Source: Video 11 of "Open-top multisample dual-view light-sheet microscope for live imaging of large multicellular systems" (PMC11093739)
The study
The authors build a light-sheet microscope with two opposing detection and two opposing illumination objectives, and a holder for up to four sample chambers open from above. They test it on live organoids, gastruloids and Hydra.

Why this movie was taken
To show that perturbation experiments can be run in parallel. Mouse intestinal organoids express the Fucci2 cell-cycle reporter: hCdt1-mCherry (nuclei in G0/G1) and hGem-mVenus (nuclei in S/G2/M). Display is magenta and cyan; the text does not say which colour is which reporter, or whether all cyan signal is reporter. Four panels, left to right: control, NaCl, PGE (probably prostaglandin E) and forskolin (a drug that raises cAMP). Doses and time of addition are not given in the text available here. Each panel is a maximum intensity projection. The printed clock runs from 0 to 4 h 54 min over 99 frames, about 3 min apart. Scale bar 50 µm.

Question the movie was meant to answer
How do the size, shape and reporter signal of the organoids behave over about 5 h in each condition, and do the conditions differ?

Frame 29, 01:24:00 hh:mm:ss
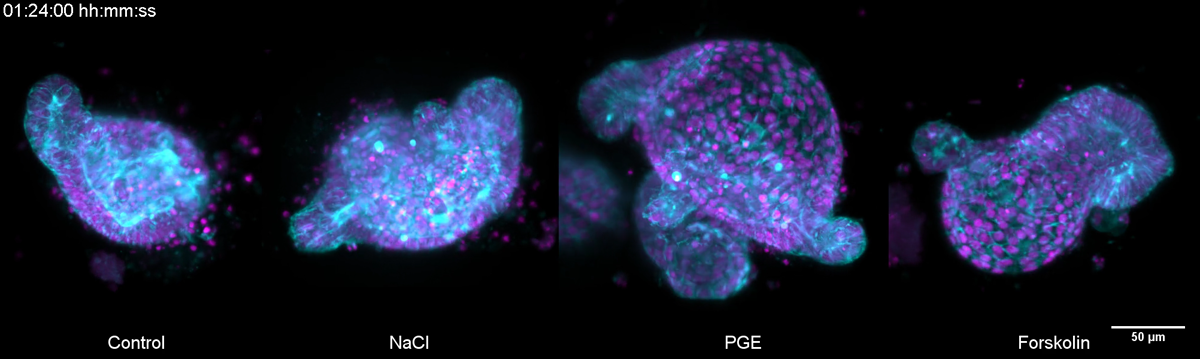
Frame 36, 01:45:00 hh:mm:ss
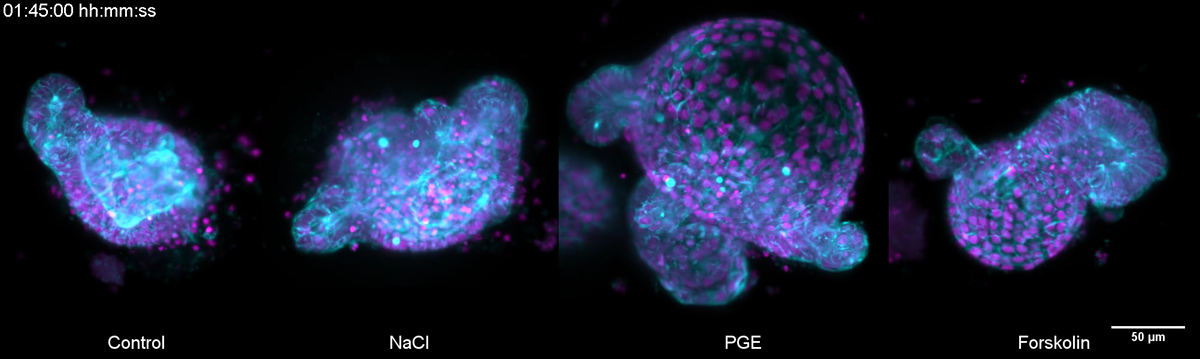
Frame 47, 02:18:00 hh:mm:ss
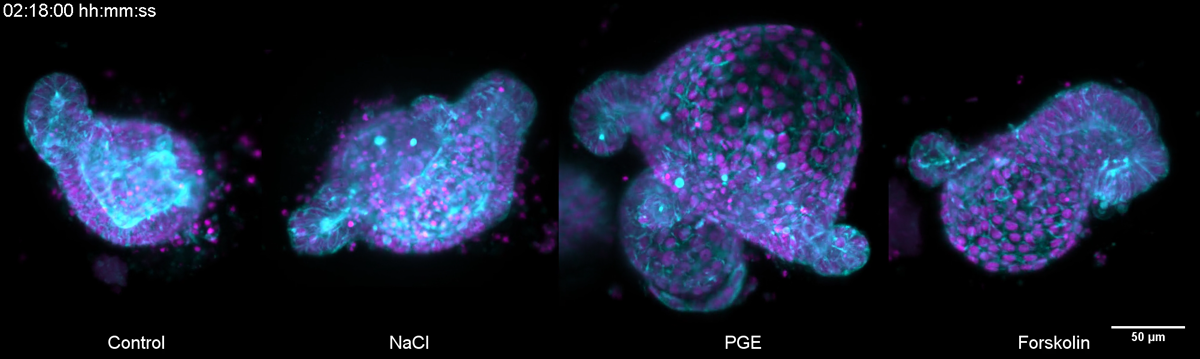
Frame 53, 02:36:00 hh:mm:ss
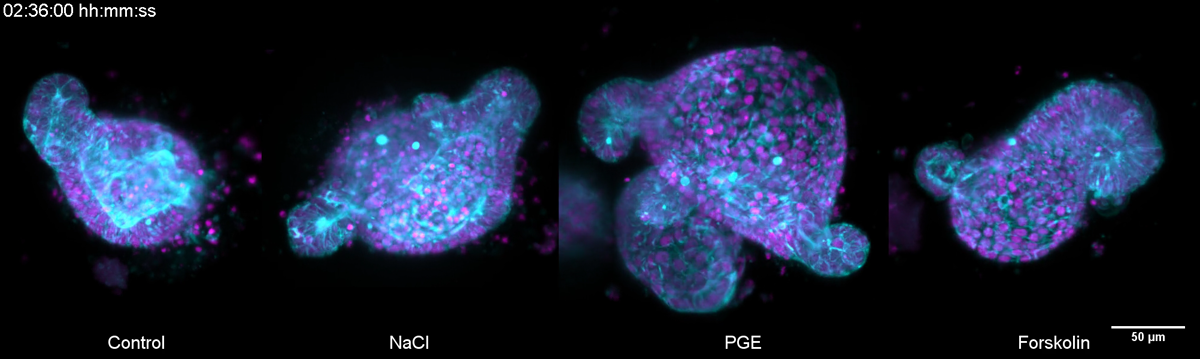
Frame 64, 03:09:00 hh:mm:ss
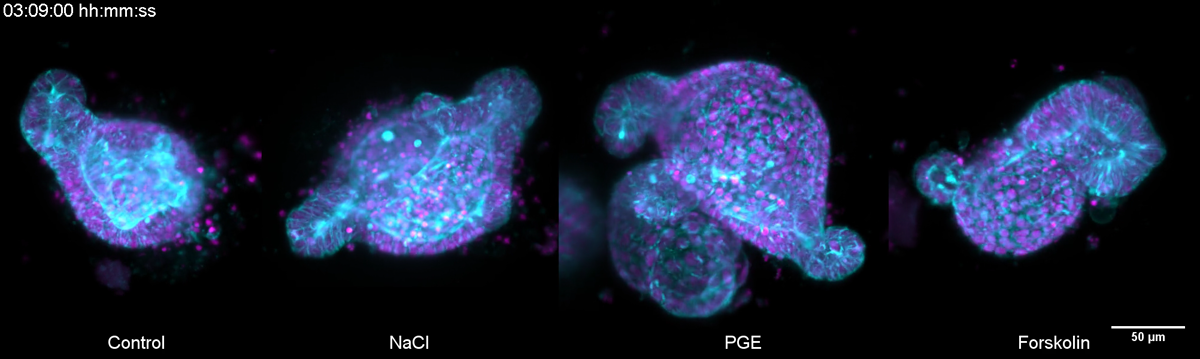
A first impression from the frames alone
Repeated fill-and-drop cycles at roughly half-hour spacing. Seen: the central wall starts to drop at about 1:21, 1:51, 2:18, 2:36, 3:06 and 3:39, so the gaps are about 30, 27, 18, 30 and 33 min. Some drops take a single 3 min step, while refilling takes 15–25 min. Known: closed epithelial lumens such as blastocysts and Hydra spheroids can cycle by filling to a limit and leaking. Inference: steady secretion against a valve-like junctional leak acts as a relaxation oscillator. A contractile pacemaker or timed junction recovery could also set the interval. The background mentions no cycling.

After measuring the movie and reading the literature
Swollen gut organoid repeatedly fills and empties
One mouse gut organoid treated with a prostaglandin swelled with fluid and then shrank partway six times at roughly half-hour spacing, a fill-and-collapse behaviour already known in other organoids; how the fluid gets out was not tested.

No test in these files shows how the fluid leaves: there is no luminal tracer, 3D volume or inhibitor, and no signal appeared beyond the wall after any of six drops. What is seen is repeated swelling and partial emptying, in the single PGE organoid.

I followed the outer wall of the central lobe along 31 rays. After filling to about 2.5 times its starting projected area, it fell six times, with last high frames at 78, 108, 135, 153, 183 and 216 min. The gaps are 30, 27, 18, 30 and 33 min, as the first reader listed. Each fall removed 17-33% of projected area; one took 30% in a single 3 min step. Three thresholds gave the same curve and, by eye, debris outside stayed put, so focus or rotation is unlikely. Four drops are sharp and two are slow sags. Regularity is modest: the gaps look non-random against pure chance, but hardly so once a 15 min refill is built in (P=0.056).

The forskolin organoid, also driven to secrete, peaks three times with its own timing; the one control and one NaCl organoid do not cycle. About 34 untreated intestinal organoids in two movies show no collapse at coarser sampling. Both liver organoids in another movie show a striking sawtooth.

Secretion against a wall that leaks and reseals is the best inference. The lower lobe does not take up the loss, so fluid probably leaves the organoid. A dim, nucleus-free hood stands outside the wall after two drops, with a thin arc at a third. It could mark a weak patch, but it was not evident at the other three, its position shifts, and a similar edge excess appears late without any drop. It may equally be a remnant left as the wall withdrew. A fixed-limit oscillator does not fit: peak size falls by a third after 160 min, and one 30 min gap followed very slow filling. Wall contraction has not been excluded.

The authors report "rapid organoid inflation and contraction" but not repetition or timing in the passages read. Repeated inflation and sudden collapse, with a rupture-and-reseal model, is published for pancreas-derived organoids (PMC7903752). A 2021 paper titled for inflation-collapse dynamics in intestinal organoids could not be opened. This is therefore a clean, fast example of known behaviour in one organoid.

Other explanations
1. Active wall contraction driving or triggering expulsion, about 15%. For: 2 of 6 drops are slow sags and cells pack closely. Against: passive recoil gives the same packing, and 30% of area lost within 3 min fits a breach. Not tested (no myosin signal or inhibitor).
2. Internal drainage into crypts or a hidden compartment, about 8%. Against: the lower lobe gained in 2 of 6 drops, by at most 3%. Parts outside the projection are unchecked.
3. Timed junction recovery or a pacemaker setting the interval, about 15% as the timing rule (separate from how fluid leaves). For: 30 min despite slow filling between 159 and 183 min. Against: an 18 min gap, and only five intervals.
4. Rotation, focus or registration change, under 5%. Against: wall retreats over the arc of rays, cells pack, debris outside stays put by eye.
5. The hood is wall remnant or shed material left at the former outline, not a leak site: about 50% for that feature alone. For: it lies inside the old outline, appears clearly in 2 of 6 drops and shifts angle.
6. Phototoxic damage making the wall leaky: not excluded. The one control, imaged in the same experiment, did not collapse.

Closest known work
Nearest paper opened: PMC7903752 (passages). Pancreas and cholangiocarcinoma organoids show "size oscillation", inflating then suddenly collapsing to about initial size and expanding again; the model has secretion, rupture above a critical stretch and resealing, building on Ruiz-Herrero's hydraulically gated oscillations. Same: sawtooth and proposed mechanism. Differs: tissue, no acute secretagogue, 30 min light-sheet interval. Left as new: half-hour cycles in one PGE-treated budded intestinal organoid.

PMC8419000 (Tallapragada 2021, Inflation-collapse dynamics in intestinal organoids; title seen in a reference list; could not be opened): by title the same phenomenon in the same organoid type. Its cycle time and drug use were not checked, so even the remaining novelty is uncertain.

PMC11999871 (passages): 0.5 µM PGE inflates intestinal organoids, and volume later falls in some despite PGE. Same drug and dose; no half-hour cycles in the passages read.

PMC8664257 (abstract only): osmotic inflation-deflation cycles in Hydra spheroids.

PMC10423710 (abstract only): PGE2-EP4 organoid swelling.

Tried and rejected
A whole-panel area mask jumped when the out-of-focus neighbour joined the main object, so it was replaced by ray outlines. The first ray version lost the wall where the thin top was dim (dropouts at 99-108 min) and was redone with a changed edge rule and lower thresholds. Signal outside the outline after drops: negative in 6 of 6. Fixed size limit: rejected, because peak size falls. Synchrony with forskolin: rejected (r=-0.04). Transfer of fluid into the lower lobe: not supported. Hood as a constant mark of the leak: not supported, seen clearly in 2 of 6 drops and similar excess present late without a drop. The area script that found no collapse in Videos 1 and 12 was not the same as the liver one, but a similar area measure readily found collapses in liver.

